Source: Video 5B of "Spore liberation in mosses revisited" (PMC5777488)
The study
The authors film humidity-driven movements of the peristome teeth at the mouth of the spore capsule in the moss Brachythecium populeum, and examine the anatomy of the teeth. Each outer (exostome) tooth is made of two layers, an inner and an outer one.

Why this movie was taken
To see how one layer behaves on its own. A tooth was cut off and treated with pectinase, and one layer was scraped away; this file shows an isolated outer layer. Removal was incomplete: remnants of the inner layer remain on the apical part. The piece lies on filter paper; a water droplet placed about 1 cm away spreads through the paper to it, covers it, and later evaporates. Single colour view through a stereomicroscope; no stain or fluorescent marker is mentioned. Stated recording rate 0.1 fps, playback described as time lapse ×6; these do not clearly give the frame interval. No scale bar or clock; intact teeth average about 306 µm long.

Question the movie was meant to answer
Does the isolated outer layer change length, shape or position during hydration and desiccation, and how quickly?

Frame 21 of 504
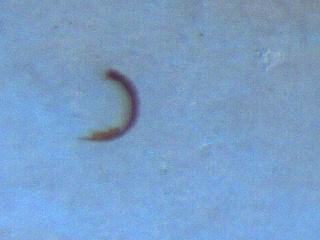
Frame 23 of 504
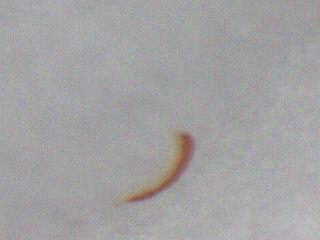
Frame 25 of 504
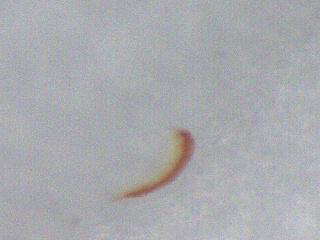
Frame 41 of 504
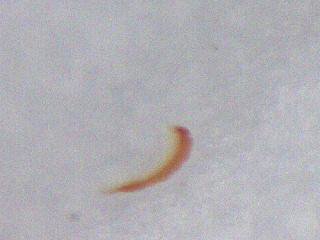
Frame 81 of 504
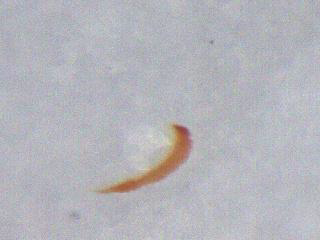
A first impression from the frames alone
One wetting cycle leaves the dry outer layer in a different shape. Seen: the layer starts as a tight C, is displaced and opened between frames 21 and 23, and stays a shallower arc after the paper turns matte. It is seen nearly edge-on both first and last, so rolling alone does not explain the difference. Established: a simple reversible hygroscopic bend should return when the wall re-equilibrates with the same air. Inference: the first C may have held stress locked in by pectinase, scraping or an earlier drying, released when water softened the wall. Flow may also have reshaped the piece, or adhesion to paper may hold back a curl. If stress is stored, the bonded inner layer may keep the outer layer pre-stressed in an intact tooth.

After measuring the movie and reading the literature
Wetting displaces and opens a moss tooth layer
In the one movie of a peeled outer tooth layer, the piece dried in a more open curve than it started with, probably because arriving water moved and opened it; the cause is untested and release of stored stress is not shown.

The outer peristome teeth of Brachythecium are two bonded layers that swell differently. This movie, the only one of an isolated outer layer, follows one piece through one wetting. Nothing here can test whether the effect recurs, and no second angle exists; cause and mechanism are therefore inferred.

What is seen is a changed outline. From first to last dry frames the chord grows from 76 to 108 px and turning along the middle falls from 96 to 57 degrees. The opening happens between frames 21 and 23, as the paper turns wet, and frame 22 catches the piece moving.

Checking again weakened parts of my account. The paper itself moves on wetting: a paper dot shifts about (+23,+22) px, leaving roughly 49 of the layer's 80 px, and the match is only fair. The record is not flat on either side: the dry layer curled slightly before the jump, and the wet layer afterwards re-curled by up to 37 degrees over most of its length and then opened by 17. The piece was thus not firmly stuck while wet.

Turning alone remains possible. One affine map fits the outlines within 0.6 px, and counting the pale inner band, the final width of 12-15 px overlaps what a large tilt predicts. Against it, the before-to-after width changes run contrary to the tilt model at 6 of 7 positions. I give pure tilt 17%.

Does water relax a stored curl? The paper points the other way: Figure 12B shows an outer layer immersed in water as a tighter C, and the text says curvature increases slightly in water. The later wet re-curling has that direction. Methods say layers in water drifted from view. I therefore favour a mechanical disturbance by water or buckling paper, with re-curling limited by contact, at 68%. The inner layer in 5A counts against any general rule: it got wet on paper, moved little beyond the paper, and returned to its dry outline (overlap 0.94).

Stored stress stays at 7-8%. The layers were dried at 60 C on gum, the order of Figure 12B and the movie is unknown, and pine scales dried under restraint lose their deformation within one cycle (PMC11313876). That is the nearest work; only the moss case would be new, and it is not shown.

The paper plots length (Figure 13), not dry shape before and after. A clamped layer in humid air, filmed from two sides over several cycles, would decide.

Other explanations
1) Viewing angle only, about 17%. For: affine fit 0.61 px; the pale inner band may be a tilted face, and counting it the final mid-arc width is 12-15 px, overlapping the 12-17 px predicted for a tilt of 50 deg. The first report's absolute-width argument therefore fails. Piece length 140 px is long against about 118 px expected dry (inferred scale). Against: compared before-to-after at 7 positions (D>0.25, model at 3 um/px), the direction of the width change is contrary to the tilt model at 6 of 7 and level at 1. The model assumes an intact strip of average width, so this is moderate. Partial tilt is likely. 
2) Stored stress released by wetting, about 8%. For: layers were dried at 60 C on gum before scraping; a dry shape that does not return is what it predicts. Against: Fig. 12B tight in water, and the bodily jump. Needs repeat cycles; not available. 
3) Plastic reshaping by flow, about 5%. For: abrupt. Against: no visible kink. Not separable from adhesion. 
4) Gum residue set the first C, about 2%. For: gum used. Against: tight C in water.

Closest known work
Nearest opened: PMC11313876. Pine scales blocked while drying (12, with 12 controls) were deformed, bent less on the next wetting (26 against 46 deg), and their deformed shape was gone after one wet-dry cycle. Same as the stored-shape idea; differs in organ, scale, and a known restraint. What would be left as new is only the case of an isolated moss layer, which is not shown here. PMC5777488 (opened): the same movie; tight outer-layer C in water; no dry-to-dry comparison found. PMC11282784 (opened at search passages only): electron microscopy of plates and ridges; no isolated-layer wetting in those passages. PMC6093493 and PMC12498252 (abstracts in search results only, not opened): spontaneous bending of isolated growing walls; sorption hysteresis in pine scales.

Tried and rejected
Rigid in-plane motion: misfit 7.6 px, rejected. Zoom change: rejected from the four upper patches; two lower ones failed (the first attempt crashed). Whole-image motion as the sole cause: the paper does move on wetting in both isolated-layer movies, which cuts the 80 px shift to about 49 px but does not remove it. Remnant position: same for tilt and bending, not decisive. Silhouette area: scale and threshold dependent, weak. Absolute width: withdrawn, depends on whether the pale band is counted. Earlier statement that the response after the jump is small: withdrawn. Wet-adhesion literature search: nothing relevant.

